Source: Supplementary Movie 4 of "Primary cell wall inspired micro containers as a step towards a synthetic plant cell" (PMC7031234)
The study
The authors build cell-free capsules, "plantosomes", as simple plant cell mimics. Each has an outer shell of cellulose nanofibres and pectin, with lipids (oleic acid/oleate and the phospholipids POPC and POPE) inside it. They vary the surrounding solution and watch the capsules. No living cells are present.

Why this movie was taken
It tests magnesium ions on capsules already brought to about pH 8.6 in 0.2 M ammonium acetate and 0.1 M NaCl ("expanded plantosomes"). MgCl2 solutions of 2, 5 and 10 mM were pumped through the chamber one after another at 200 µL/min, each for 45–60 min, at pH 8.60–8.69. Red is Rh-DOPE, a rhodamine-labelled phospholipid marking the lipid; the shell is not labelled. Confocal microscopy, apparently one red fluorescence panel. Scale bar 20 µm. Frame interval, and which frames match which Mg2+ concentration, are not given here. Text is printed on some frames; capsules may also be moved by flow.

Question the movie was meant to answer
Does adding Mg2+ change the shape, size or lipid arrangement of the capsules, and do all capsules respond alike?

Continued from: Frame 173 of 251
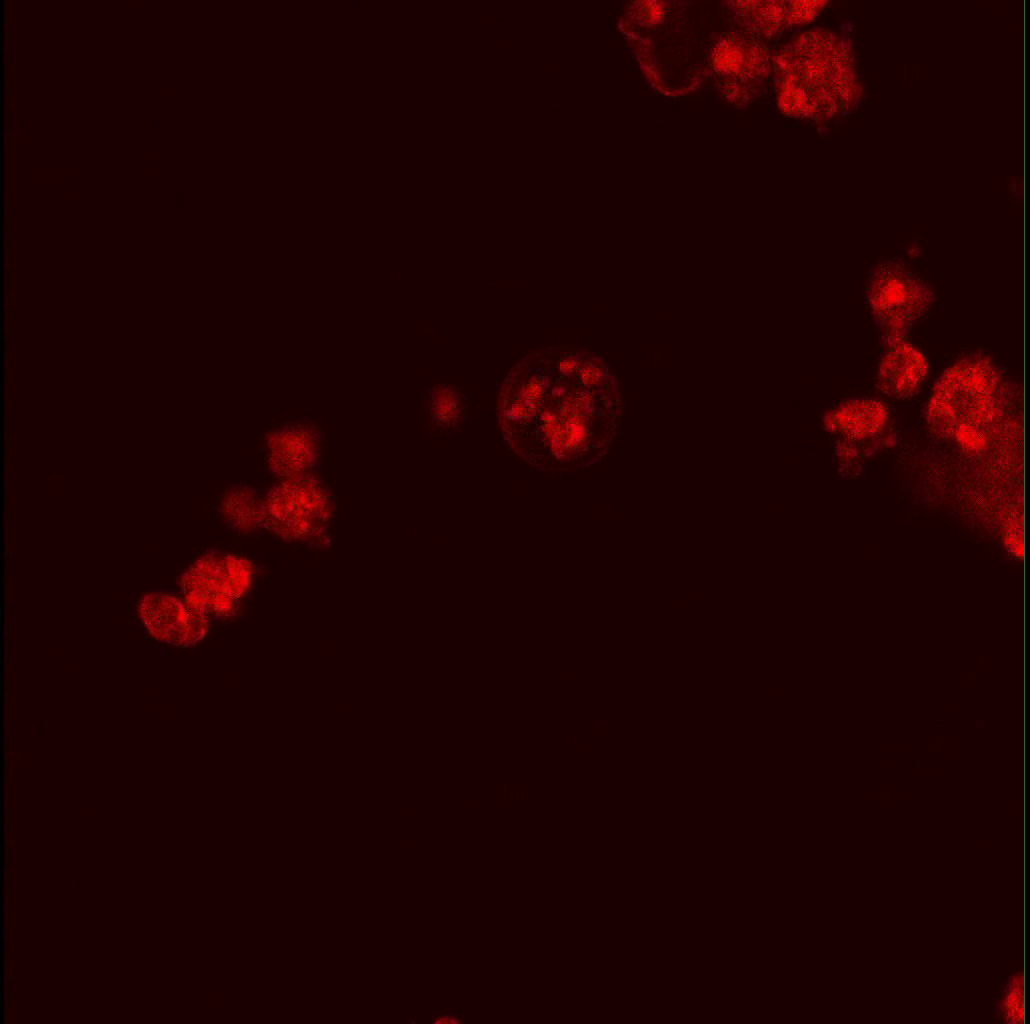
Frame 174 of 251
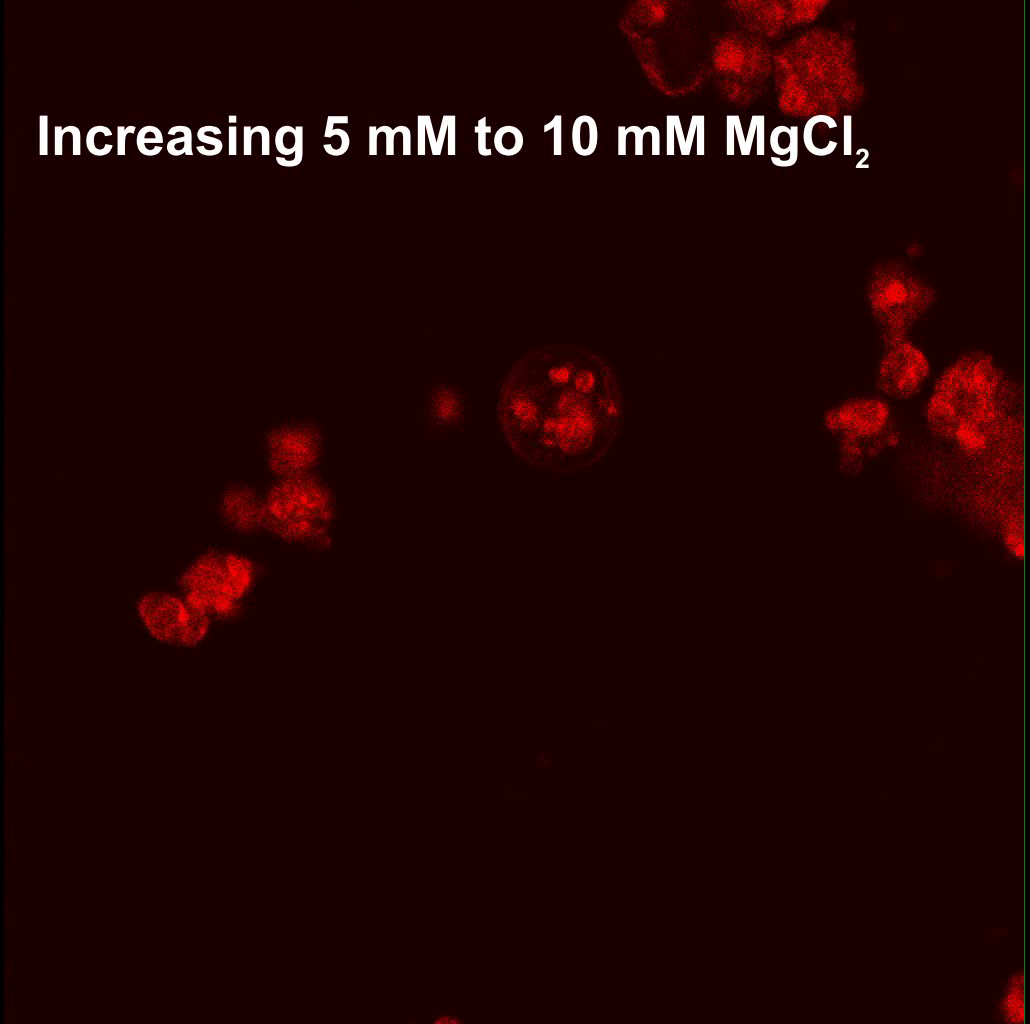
The attached plantosomes enter the 5-to-10 mM MgCl₂ switch still expanded, so this view is best read as the endpoint of the 5 mM step and the baseline for 10 mM. The concentration that I called unknown was therefore nominally 5 mM by the end, and it caused no visible collapse, swelling or lipid release in the capsules followed here. Their spacing is nearly unchanged, and the angular contour stays slack.

The stable capsule remains round and about 12 µm across. Its Rh-DOPE boundary can be traced faintly around most of the circumference, with a second line just inside one side, perhaps a membrane fold or layered lining. The lipid bodies have rearranged: two sit separately near the top, one with a rim around a darker centre, the elongated side group is now more compact, and a small body lies against the opposite edge. The broad central mass could be overlapping bodies or fusion; the separate neighbours argue against wholesale Mg²⁺-driven aggregation.

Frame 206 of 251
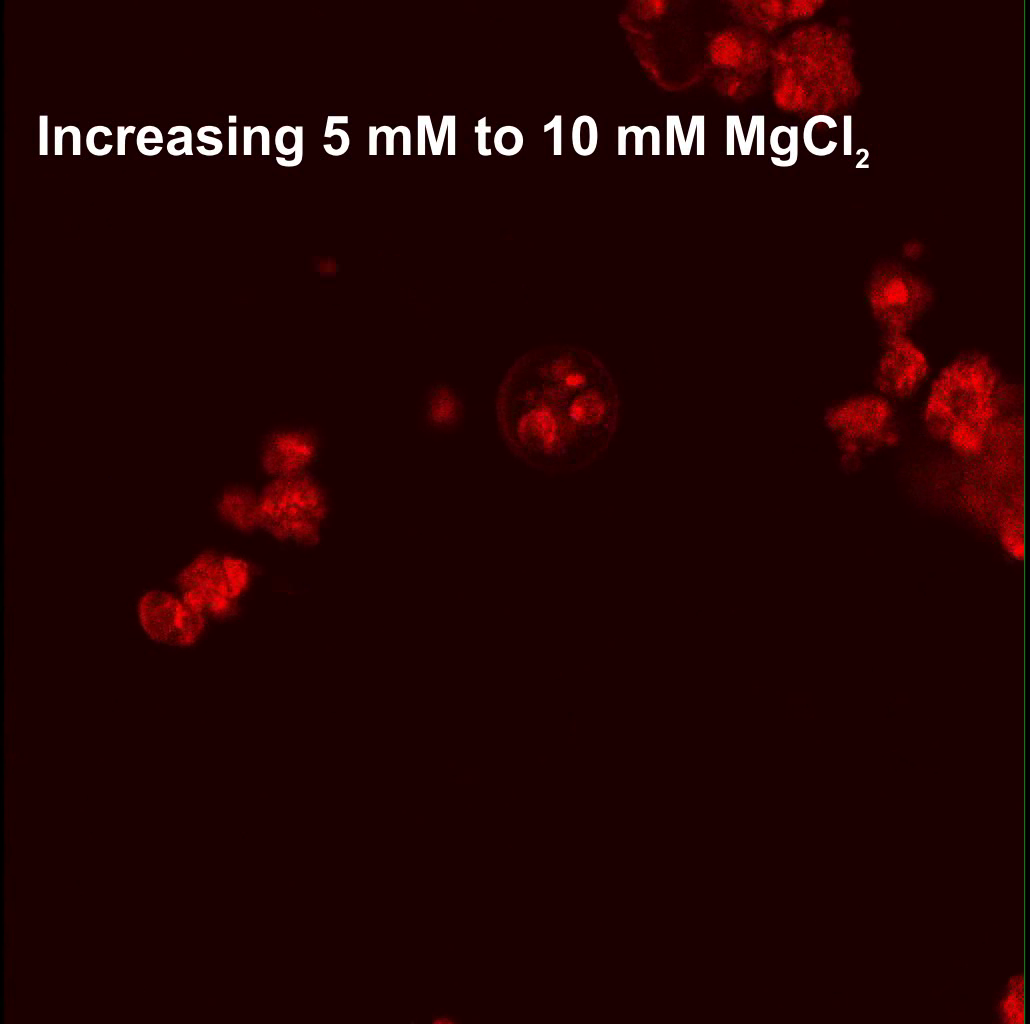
The attached plantosomes tolerate the early switch from 5 to 10 mM MgCl₂, with no visible collapse, swelling or lipid release, though the label does not show how much Mg²⁺ has reached their interiors. The stable capsule keeps its round, 12 µm Rh-DOPE boundary while its lipid bodies remain mobile. The broad central mass opens into separate bodies, which crowd into a hazy group, line up across the upper lumen and spread again. That mass was therefore mostly a temporary grouping or overlap, not lasting Mg²⁺-driven fusion.

Two larger rounded bodies end on opposite sides of the lumen, one with a clear rim brighter than its centre, again suggesting vesicles or layered membrane. They could have grown by merging, but no merger can be followed and bodies move through focus.

The granular chain stays joined, with its upper group shifting only about 0.5 µm, and the angular contour stays slack. In the bright compact capsule, most of the gaps between the main lipid mass and the small bodies below it have closed, while its total lipid area is unchanged. This could be Mg²⁺-driven sticking, or a slight roll. Faint small bodies come and go, probably carried by flow, so extra Mg²⁺ has not visibly drawn capsules together.

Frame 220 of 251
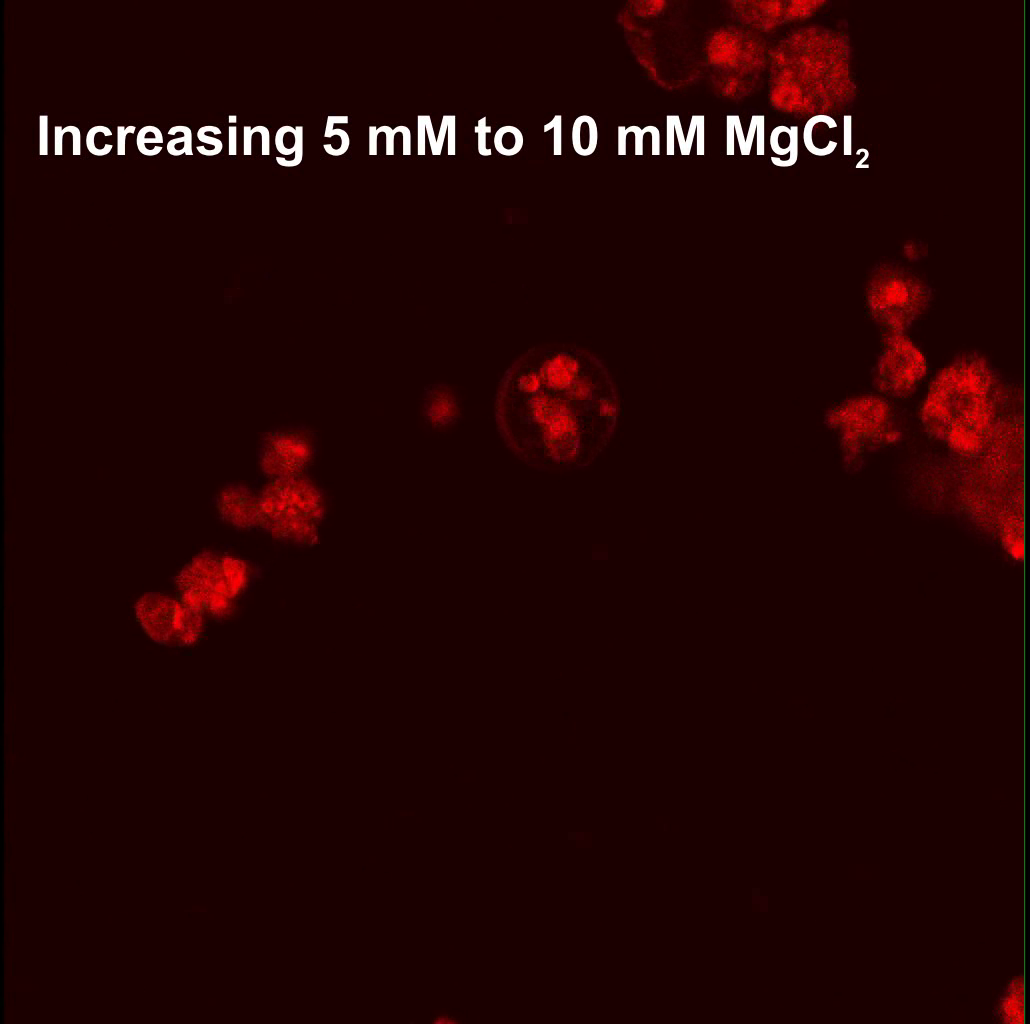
The attached plantosomes continue to withstand the 5-to-10 mM MgCl₂ switch, with no visible swelling, collapse or lipid release. The stable capsule keeps its thin, round Rh-DOPE boundary, about 12 µm across, so any Mg²⁺ entering has not shrunk the enclosed lumen.

Its lipid bodies still trade places: they spread toward one side, gather above, form a loose column, scatter into many small pieces and end as a rounded body near the top, a central chain and a small body against the edge. The two large rimmed bodies do not persist as a recognisable pair, and many small bodies remain, so their apparent growth is poor evidence for fusion. Such repeated regrouping fits Brownian motion in a fluid lumen, with bodies also crossing the focal plane.

A small bright body appears beside the granular chain and is soon gone, probably carried past by flow without firm attachment. The angular contour looks slightly more crinkled but remains slack, consistent with flexible membrane or a focus change rather than Mg²⁺-driven tightening.

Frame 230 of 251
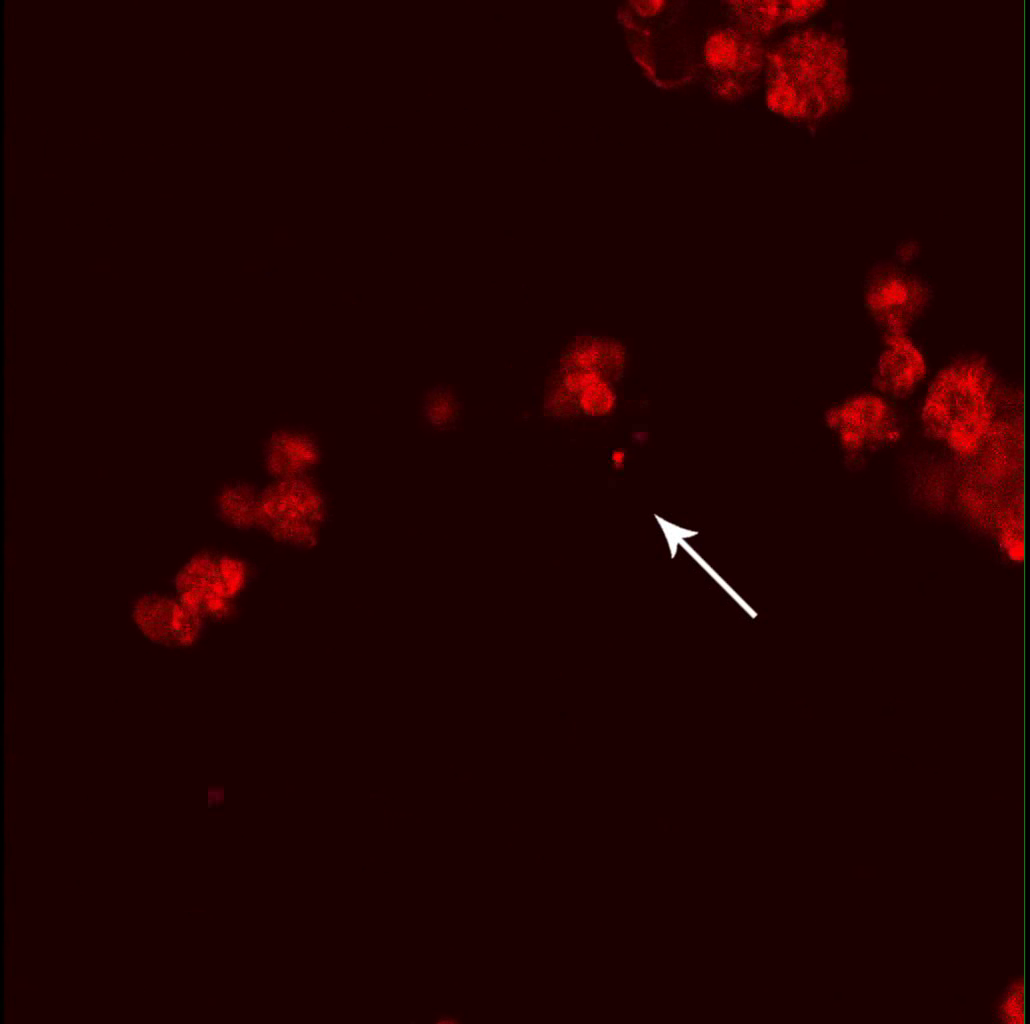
The stable plantosome, the best-followed expanded capsule, abruptly collapses after the switch toward 10 mM MgCl₂. Its 12 µm Rh-DOPE boundary stays round without prior sustained shrinkage, with mobile lipid bodies inside, up to the frame just before the event. In a single frame step the boundary is gone and the lipid is packed into a cluster about 10.5 by 7.5 µm, displaced by about 4 µm. One small bright body and a fainter one lie just outside the former outline; they may be expelled fragments, but similar bodies drift past elsewhere.

If the earlier Mg²⁺ steps lasted the stated 45–60 min, a frame is roughly 40 s. The collapse was therefore over within about a minute, yet came some 37 min after the 10 mM label appeared. In other work, myristoleic acid vesicles hold at 2 mM Mg²⁺ but precipitate above about 4 mM (PMC4284475), and Mg²⁺ crosses mixed oleic acid membranes within minutes (PMC4802160). Here Mg²⁺ probably paired with oleate and drew membranes together, but the delay fits slow weakening or a chance rupture better than an instant response to a threshold. Osmotic or flow-driven rupture could look similar, and the unlabelled shell's fate is unknown.

The granular chain and the slack angular contour persist, so responses differ between capsules. My earlier emphasis on Mg²⁺ tolerance therefore holds only for the period before this failure.

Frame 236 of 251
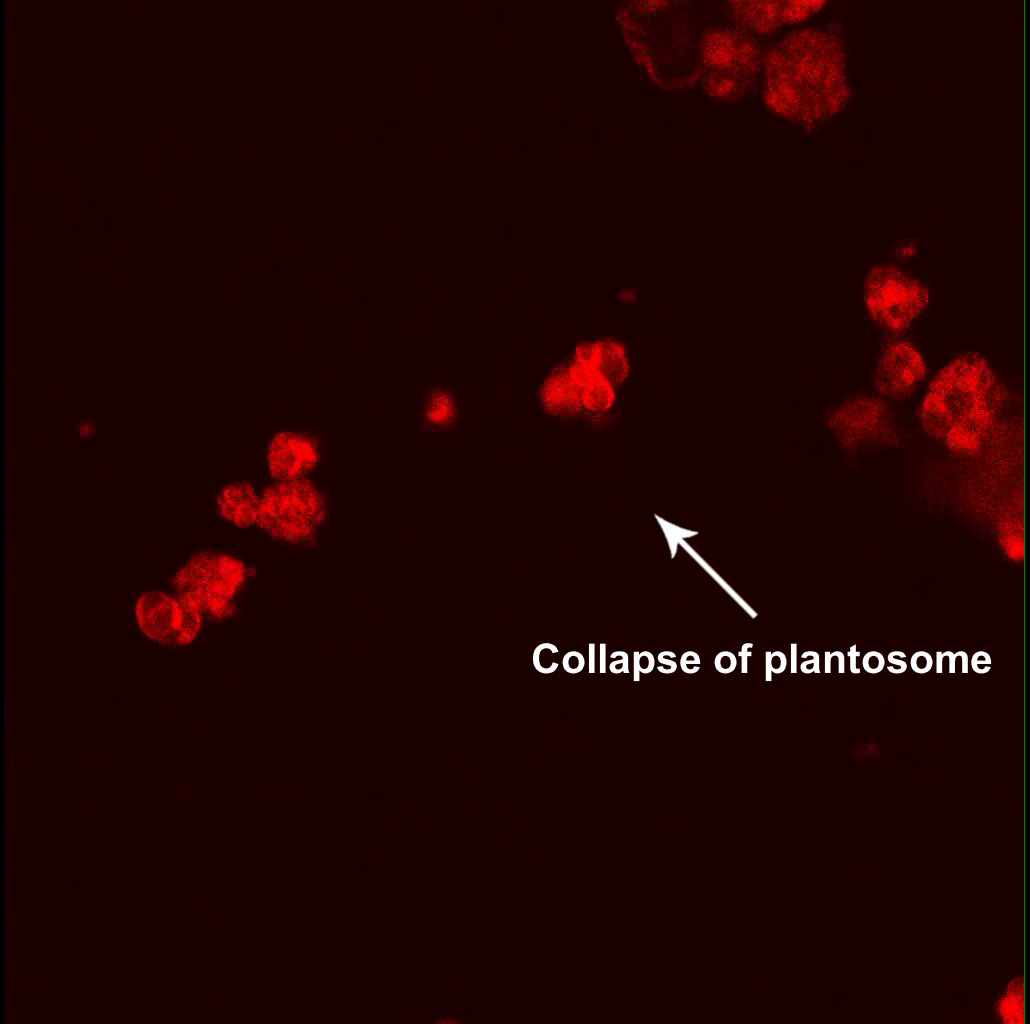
The collapse lasts: the printed label now confirms it, and the former stable plantosome neither re-expands nor regains its 12 µm Rh-DOPE boundary. Its lipid bodies, which used to scatter and regroup, now keep much the same arrangement in a cluster about 10.5 by 7.5 µm. They are probably held together by Mg²⁺ bridging, or packed tightly by the retracted membrane or shell. Once a focus change sharpens the cluster, several bodies show bright rims around darker centres, so collapse packed distinct vesicle-like bodies together rather than merging them into one oil droplet. The cluster also stays in place, so something still anchors it, perhaps shell material.

Small bodies beside it change position and disappear, and similar ones pass elsewhere. The possibility that they are expelled fragments is therefore weaker; flow may have carried them in.

The attached neighbours and the slack angular contour persist. The brighter, clearer rims in the granular chain come with refocusing and are not evidence of a new Mg²⁺ response.

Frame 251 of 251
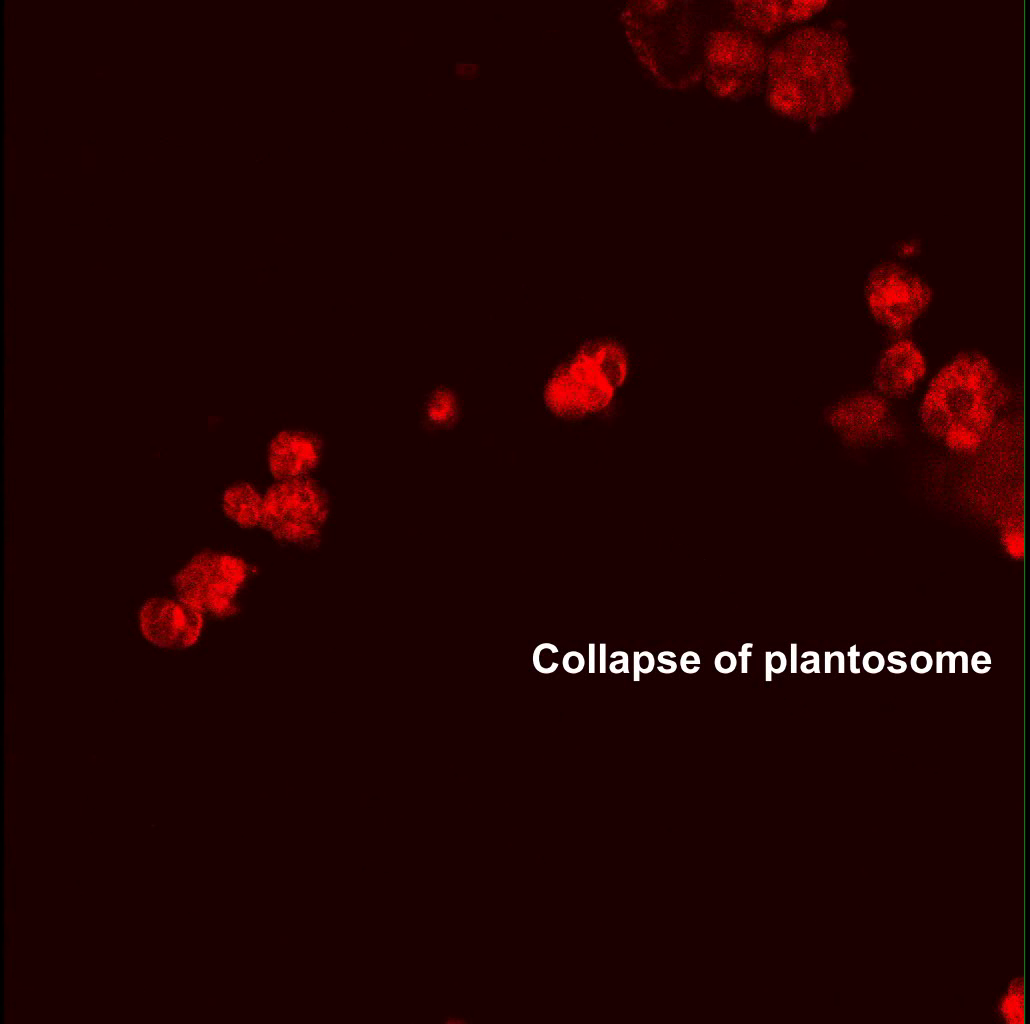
The collapsed plantosome does not recover; its lipid only packs slightly more closely. The lobed cluster becomes a smoother oval, about 10.5 by 7 µm, with its projected area down by roughly a tenth. The small rimmed body at its lower side presses into the neighbouring mass and loses its sharp dividing edge, but its dimmer centre and bright outer rim can still be made out at the end. A larger vesicle-like body also keeps its Rh-DOPE rim and dark centre, which narrows. Mg²⁺ paired with oleate would let membranes flatten against each other, which fits this gradual rounding, though a slight roll or focus change could look similar. Packing without wholesale merging remains the better reading, and the surviving rims argue against complete conversion to an oil droplet.

The attached neighbours keep their places, and the slack angular contour persists, though fainter. The small hollow capsule at the end of the granular chain still has its rim and inner partition, at much the same size, so not every lipid-bounded space fails. Thus the followed expanded capsule held through 2 and 5 mM and collapsed well after the switch to 10 mM, while its attached neighbours changed little. Mg²⁺ is the likely trigger, but one collapse without a control cannot establish a threshold.

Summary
These plantosomes enclose oleate and phospholipid in an unlabelled cellulose–pectin shell. Near pH 8.6, partly ionised oleate probably keeps membranes hydrated and apart; Mg2+ can neutralise that charge. At the start (frame 1), Rh-DOPE shows two clearly expanded capsules, an angular slack membrane and many compact granular capsules. At 2 mM MgCl2 (labelled by frame 21), the expanded capsules kept their form. The lipid-capped one drifted freely and left view by frame 94, still intact. The stable capsule kept its 12 µm round boundary while its lipid bodies scattered and regrouped, as in a fluid lumen; only a faint side bulge receded, and it was gone after the recording gap at frame 95. It also held through the 5 mM step (frames 107–174). After the switch towards 10 mM it collapsed in a single frame step (229 to 230) into a cluster about 10.5 by 7.5 µm, and did not recover by frame 251. Mg2+ probably drew membranes together until the boundary failed. Attached compact neighbours, the slack membrane and a small hollow capsule at the end of the granular chain persisted. The frame interval is not printed, but if each step lasted the stated 45–60 min a frame is roughly 40 s. The collapse then took under about a minute and came some 37 min after the 10 mM label appeared.

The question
The movie answers this partly. One expanded capsule lost its round boundary and much of its enclosed volume after the switch towards 10 mM, and its mobile lipid bodies became tightly packed (compare frames 174, 229, 230, 236 and 251). It showed no such change at 2 or 5 mM (frames 21–174). Capsules did not respond alike: attached compact ones, the slack membrane and the small hollow capsule changed little, while the lipid-capped capsule left before 5 mM. Capsules labelled "collapsed" at frame 21 were already compact at frame 1, so their history is unseen. In the paper's separate pH movie, which reports no added Mg2+, a capsule kept its diameter for its last 65 or so frames after the pH 8.6 step, but had earlier crumpled and shrunk by nearly a fifth at pH 8.0. Shrinkage therefore does not need Mg2+. With one collapse, no matched Mg2+-free flow control and unknown local concentration, neither cause nor threshold is established.

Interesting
1. The stable capsule failed abruptly, without earlier shrinkage and long after the switch. In other work Mg2+ crosses mixed oleic acid membranes in minutes (PMC4802160), so the delay suggests slow weakening or chance rupture of a weak spot, unless the chamber exchanged slowly. The added 5 mM MgCl2 is only a few per cent of the surrounding osmolarity, so simple osmotic shrinkage seems too small. Abruptness is well supported; mechanism is not. Test many capsules with slow Mg2+ ramps, long holds at 5 mM, osmotically matched NaCl and chelation with EDTA.

2. Lipid bodies stopped rearranging at collapse, yet at least two kept a bright rim and dimmer centre to the end. Mg2+ may lock vesicles together without fully merging them. I am fairly sure of the immobilisation, unsure about fusion. Two-colour lipid mixing, lumen dyes and FRAP would separate adhesion from fusion.

3. The slack angular membrane and the small hollow capsule outlasted the round boundary. Membrane tension, capsule size, shell support or lipid composition could set vulnerability, but this is speculative with one example each. Labelling the shell and measuring tension before adding Mg2+ would test it.

